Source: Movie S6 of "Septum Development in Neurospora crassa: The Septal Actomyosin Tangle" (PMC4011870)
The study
The authors tag actin and other proteins with GFP in the filamentous fungus Neurospora crassa and film living hyphae by confocal microscopy, to describe how cross walls (septa) are built. Hyphae are tubular cells that grow at their tips and are divided into compartments by septa with a central pore.

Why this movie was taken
It follows one instance of septation-related actin behaviour in detail. The strain expresses Lifeact-GFP (green), which reports actin; no drug treatment is mentioned. It is a single-panel, single-channel view of a long hypha running across the field, with parts of other hyphae visible. There are 43 frames. No clock is printed and the frame interval is not stated for this movie; scan intervals in the study were 0.5 to 13 s. Scale bar 10 µm.

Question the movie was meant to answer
How does the distribution of actin along the hypha change over time, and what becomes of each place where it accumulates?

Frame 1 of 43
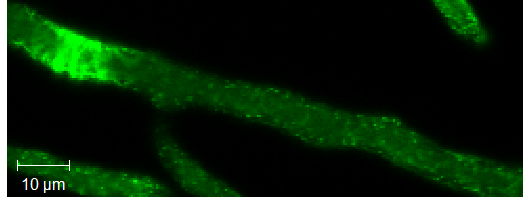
The main hypha has already committed actin to one stretch of its cortex, probably a septation site at an early stage, before a narrow ring has formed. Lifeact-GFP binds filamentous actin, and here it reports a band roughly 10 µm long that spans the hypha a short distance from a side branch, with strands running mostly across or obliquely to the long axis. In Neurospora, such a broad meshwork of cables, called a septal actin tangle, is known to appear more than 5 min before constriction and to coalesce into the contractile ring within 2–3 min [PMC3998894]. Myosin-II (MYO-2) is needed for both structures [PMC5133687], and the only formin, BNI-1, reaches the site before the membrane folds in and then stays with the ring [PMC3265482]. Whether the formin already nucleates the tangle's filaments is a guess. The ring then tightens as the plasma membrane folds inward and new wall is laid down behind it, leaving a central pore through which cytoplasm can still flow between compartments.

Elsewhere the hypha shows only a diffuse signal, probably unbound probe, and small puncta concentrated along the cortex. These are probably actin patches, which in fungi mark endocytosis. The enlarged stretch farther along holds only such puncta, so no second site is evident yet. The movie can test whether the band condenses into a ring and constricts or disperses, and whether other sites arise. One still image cannot tell assembly from disassembly, nor the direction of growth.

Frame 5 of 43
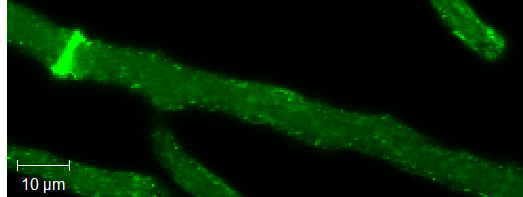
The actin tangle condenses into a narrow cortical band, almost certainly the ring that will build a septum, which confirms the first note's reading that this was assembly. Filaments first pack into a denser mass with strands still reaching out along the cortex on both sides. The mass then narrows, its flank away from the side branch clearing first, and by now a sharp band about 2 µm wide crosses the hypha within the original zone. Myosin pulling crosslinked filaments together probably drives this, while outlying filaments disassemble. The saturated Lifeact-GFP signal cannot show how much actin each route accounts for.

This is compaction along the hyphal axis, not yet constriction: the band still reaches both sides of the hypha, so no inward closure is evident. The rest of the hypha keeps only scattered patches, except for a faint streak that has just brightened on one side of the cortex about 40 µm away, beyond the branch. It could be a second site starting or only a few passing patches. The neighbouring hypha's tip has advanced almost 4 µm, showing that the culture is actively growing.

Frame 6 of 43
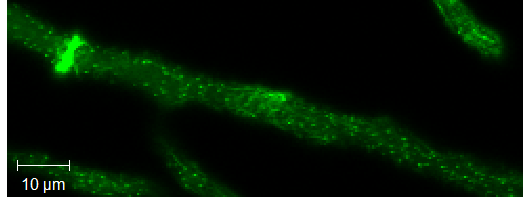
The hypha is probably starting a second septation site on the far side of the branch, about 40 µm from the first ring. Fine Lifeact-GFP-labelled strands now form a loose mesh roughly 10 µm long there, brightest against the side of the cortex where the faint streak appeared a frame earlier. This resembles the early tangle stage, with new filaments probably being nucleated, though a passing cluster of patches is still possible.

The focal plane has moved toward the hyphal surface, as puncta now cover its whole face and the outline looks narrower. That shift could exaggerate how suddenly the mesh appeared, but neighbouring cortex in the same plane lacks such strands.

The first ring persists as a dense band with a few short strands beside it. Its slightly shorter span follows the shallower plane and is not evidence of constriction.

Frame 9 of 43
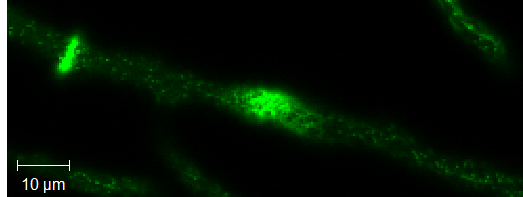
The second site is now clearly a septal actin tangle, which rules out the passing patch cluster I had left open. Filaments first build up against one side of the cortex, then fill in across the hypha to form a dense core about 8 µm long, with a looser mesh extending along the cortex away from the branch. Growth from one side suggests that nucleation, perhaps by formins, starts in a local patch of cortex and spreads around the circumference. The accumulation is real, because it brightens while the rest of the hypha and its neighbours dim, probably from focal drift or bleaching. That dimming therefore cannot be read as patches being consumed to supply the tangle.

The first ring has meanwhile shed its side strands and stands as a clean, straight band, still about 2 µm thick and spanning the hypha without clear constriction. The two sites are at different stages of what looks like the same sequence, so septation is probably timed locally.

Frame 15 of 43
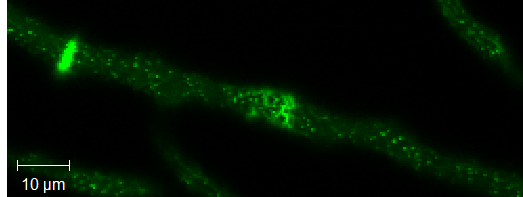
The second tangle reaches its peak and then loses most of its filamentous actin, so it is not simply repeating the first site's condensation into a dense ring. Its dense core first shifts about 5 µm away from the branch within two frames, while the mesh on the far side clears and a looser mesh fills in on the branch side. This probably reflects local filament assembly and loss, though myosin-driven sliding is possible. The core then packs into a short transverse band, but instead of brightening it breaks into oblique strands, leaving a thin, ragged line with scattered remnants. The site's signal above the surrounding cytoplasm falls by roughly 70%. Bleaching or defocus alone is unlikely, because the first ring stays intense and patches elsewhere remain crisp.

Severing and depolymerisation now probably outpace nucleation. The line could be a sparse ring precursor or the remains of a failing site, so my suggestion that both sites follow the same sequence is now less secure. The first ring persists, with no convincing constriction.

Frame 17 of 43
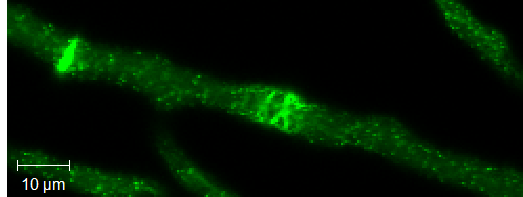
The second site is still an active tangle, and its filaments are probably being bundled into cables running around the cortex. The ragged line and scattered fragments first separate into two loose clusters. Continuous Lifeact-GFP-labelled cables then appear: a transverse and an oblique one meet on the side away from the branch, and fainter transverse strands lie several micrometres toward the branch. Crosslinkers and myosin could align existing filaments this way, while new filaments may also be added.

The whole hypha and its neighbours brighten together in the last frame, probably from a focal or detection change, so the signal does not measure new assembly, and some cables may simply have come into focus. Relative to the surrounding cytoplasm the site has hardly gained actin. The earlier loss was therefore probably real, but the cables weaken my suggestion that the site was failing. They have not yet merged into one ring.

The first ring remains a dense band with no clear constriction.

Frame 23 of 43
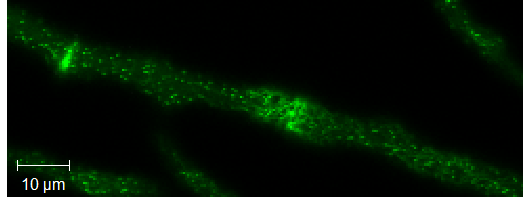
The second tangle goes through another round of actin assembly and loss without yet leaving a stable ring. Its separate cables are first bridged by new mesh, which fills into a dense, nearly saturated mass about 10 µm long. This gain is probably real nucleation, because the rest of the hypha does not brighten with it. The mass then thins quickly into two clusters; a short transverse cable briefly stands out in the one farther from the branch, then fragments. Disassembly probably outpaces bundling again, so the earlier "peak" was only one of at least two surges, and the cables were not a steady step toward a ring.

The first ring also thins from about 2 to just over 1 µm, dims, and shortens by about a third, from 7 to under 5 µm, pulling away mainly from one side while the hypha beside it hardly looks narrower. Constriction or actin loss as the septum matures is possible, but the focal plane again seems to be moving toward the hyphal surface, which could produce part of the same change and exaggerate the second site's decline. Crisp patches elsewhere argue against bleaching alone.

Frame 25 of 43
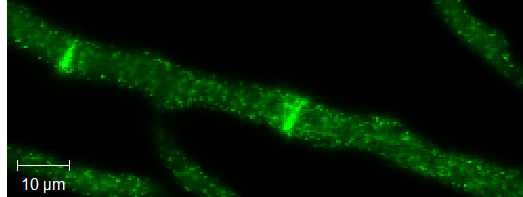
The second tangle has now produced a ring-like band, so it is probably advancing toward a septum after its repeated surges of assembly and loss. Its Lifeact-GFP-labelled filaments first show as an open mesh of short, roughly parallel strands. One frame later, a dense transverse band about 2 µm wide crosses the hypha where the cluster farther from the branch lay, while the nearer cluster no longer stands out. Myosin and crosslinkers probably gathered the filaments there as outlying ones disassembled, since the site's total signal barely changes as the band appears. The band still flares at one side of the cortex, so compaction looks incomplete, and nothing shows constriction of this band.

The switch may be less abrupt than it looks: focus has probably moved deeper, because the hyphae look wider and hazier inside, and a band already forming there could simply have come into view. The first ring regains brightness and some length in this plane, so its earlier shortening was partly optical. It spans only about 6 µm, however, against 7 µm at frame 17 in a plane no deeper than this one, and remains thinner. Constriction or loss of its outer actin is therefore possible but not shown.

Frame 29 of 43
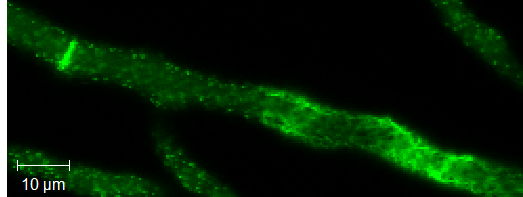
The second site loses its ring-like band instead of going on to form a septum, while the hypha assembles actin in a new stretch farther from the branch. The band thins, then within a frame or so gives way to scattered strands, which reopen into a loose cortical mesh over 10 µm long. Defocus is an unlikely cause, because the first ring stays sharp and dense. My reading that this band was advancing toward a septum was therefore premature. Probably its filaments were not stably crosslinked or anchored, so severing outpaced bundling.

The new assembly begins as diffuse mesh in the enlarged stretch plus a faint oblique band about 30 µm from the lost one. Both brighten quickly and nearly merge into a tangle roughly 20 µm long, probably through formin nucleation. Actin released from the failed band could feed it, but the timing alone does not show that, and the second site is itself regaining mesh. The band within the new tangle may be another transient bundle.

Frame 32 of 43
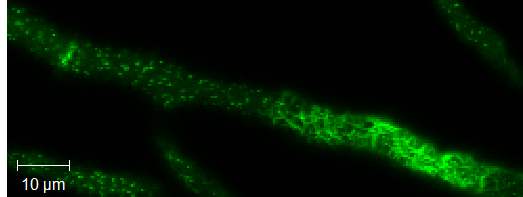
The hypha now links its second site and the newer tangle into one continuous actin meshwork roughly 40 µm long, so neither is condensing into a ring. The sparse cortex between them fills first with loose strands, then with dense mesh, while the second site loses filaments on its branch side. The centre of the second site's mesh therefore travels about 6 µm away from the branch in three frames, both edges advancing. Its signal also about doubles on the way, so filaments are probably being added, and sliding alone does not explain the link. Directed movement remains possible: in this study's MYO-2-GFP and other Lifeact-GFP recordings the authors describe filaments moving from a new septum toward the next site. In Aspergillus, myosin-II strings can begin to coalesce at one place and then shift to another before forming a ring [PMC3281053].

The newer tangle stays the denser part and keeps its position, having brightened before the link formed. Its oblique band opens into looping strands, which supports the earlier caution that it was a transient bundle. Crosslinking or myosin-driven compaction apparently has not yet held filaments at one position.

Focus has again moved toward the hyphal surface, since puncta cover the hypha's face and the first ring looks short and ragged. This probably sharpens the mesh and does not show ring loss. Thin transverse strands now stand out midway along the mesh and near its far end, but they could be chance alignments.

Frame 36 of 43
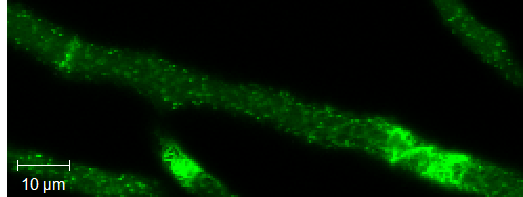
The hypha withdraws actin from the second site and concentrates it in the newer tangle, while the side branch starts a septation-like tangle of its own. The linking mesh opens into sparse strands, and within about three frames the second site holds only patches, so it has now dispersed, at least for the moment. The newer tangle also loses its outer strands, shrinking to about 20 µm with a dense core roughly 8 µm long at the end away from the branch and oblique cables reaching back from it. Filament disassembly plus local bundling, probably by myosin and crosslinkers, explains this better than sliding, since the linking mesh now fades where it lies and the newer tangle's centre does not move.

In the branch, mesh rises above the patches one to two frames after the second site begins to thin and becomes a saturated mass, probably through new filament nucleation. Deeper focus likely exaggerates the final brightening, but both accumulations were visible beforehand.

The first ring again spans about 6 µm, most of the hypha's width, so its ragged look was partly optical. It stays dimmer than before even in this plane, suggesting actin loss as the septum matures, though bleaching is possible.

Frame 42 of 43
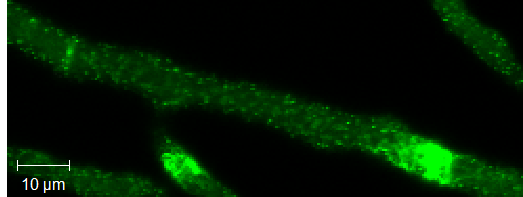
The newer tangle is now compacting along the hyphal axis, much as the first site did before its ring formed. Its oblique cables are first swallowed by fresh mesh, which fills about 20 µm of hypha and briefly spreads a few micrometres farther from the branch, probably a burst of formin nucleation. Both flanks then draw in, leaving a dense mass about 6–7 µm long, sharp-edged away from the branch and trailing thinning mesh toward it. Myosin and crosslinkers probably gather the filaments while the outliers disassemble; saturation hides how much each contributes. There is no narrow ring yet, and the second site's lost band shows that condensation can fail.

The second site still holds only patches, which strengthens the case that it has dispersed. The side branch's tangle loosens into looping mesh and then partly refills, so it remains dynamic and has not formed a ring. The first ring persists as a thin, faint band whose visible span varies with focus, so constriction remains unproven.

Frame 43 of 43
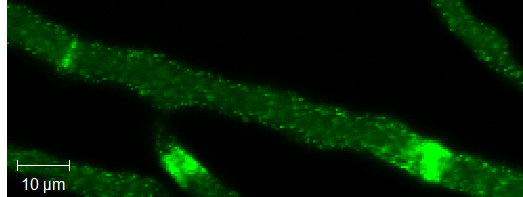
The newer tangle condenses into a ring-like band, repeating what the first site did before its ring formed. The band, whose densest part is about 2–3 µm wide through most of the hypha, stands where the densest column of filaments already lay, while actin on the side away from the branch largely clears and the trailing mesh toward the branch thins. Because that column stays in place, filaments were probably drawn in from both flanks by myosin and crosslinkers as outliers disassembled. A flare about 7 µm long remains along one side of the cortex, so compaction is uneven around the circumference. The focal plane seems deeper, which may exaggerate the narrowing.

The first ring stays put as a faint line about 6 µm long, shorter than the hypha is wide, so constriction is possible but unproven. The side branch keeps a dense mass but no ring.

By the movie's end, one site has held a ring, the second has lost its band and dispersed, and this one may be settling. Since the second site's band also failed, a lasting septum here is likely but not shown.

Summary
Septation in this hypha starts when a stretch of cortex assembles a loose actin mesh, the tangle, reported by Lifeact-GFP. In Neurospora the tangle is known to coalesce into a contractile ring [PMC3998894] that guides membrane and wall inward; myosin-II takes part in both [PMC5133687], and formin joins before the membrane folds in [PMC3265482]. No frame interval is given, so times are frame numbers. The first tangle (frame 1) compacts into a 2 µm band by frame 5, sheds its side strands by frame 9, and stays in place to the end while thinning and dimming. A second tangle appears about 40 µm away, across the branch point (frames 5–9). It surges and thins twice, forms a band by frame 25 and loses it by frame 27. Meanwhile actin builds farther along, merges with the second site's mesh (frames 30–32), then remains only in the distal part (frame 36), which compacts into a band by frame 43. The side branch assembles its own tangle from about frame 34. Neither membrane nor wall is labelled.

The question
The movie answers this partly. Actin goes from scattered cortical patches to broad local meshes, but not every accumulation becomes a ring. The first condenses and persists. The second, despite a band at frame 25, disperses to patches by about frame 35. Net accumulation shifts about 25–30 µm and condenses at frame 43. The newer tangle brightens in place before the link forms, which favours new assembly; yet the second site's mesh creeps about 6 µm toward it before fading, so some filaments may move. The branch tangle's fate is unseen. The first ring shortens from 7 to about 6 µm between comparable planes (frames 17 and 25), which hints at constriction but does not prove it. The last band's persistence falls beyond the movie.

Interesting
The second site loses a ring-like band, and actin condenses elsewhere. Site choice may stay reversible until something, perhaps septation-network (SIN) kinases, anillin, septins or early wall synthesis, anchors the ring. In Neurospora lacking the SIN-linked kinase MST-1, tangles often fail to coalesce [PMC3998894]; in Aspergillus, myosin-II strings can disperse and coalesce elsewhere [PMC3281053]. In this study's other Lifeact-GFP recording (Movie S4), a band nearly vanishes and then re-forms in place, so loss need not be final. I am confident of the loss, less so of its cause. Co-imaging anchors with actin, or photoactivating tangle actin, would test anchoring and separate relocation from new assembly.

The second tangle surges at least twice before its band forms. Nucleation could be pulsing, perhaps through Rho GTPase feedback on formin. Confidence is moderate, since focus drifts. Timed z-stacks with formin and active-Rho reporters would show whether they peak before actin.

The branch builds its tangle as the second site disperses. The authors' MYO-2 recording (Movie S5) is described as filaments moving from a new septum to the next site and into a branch, so delivery is one possibility; a shared cell-cycle or calcium cue, or competition for actin, are others. Confidence is low from one example. Timing many sites alongside nuclear markers, and laser-ablating one tangle, would distinguish these from coincidence.

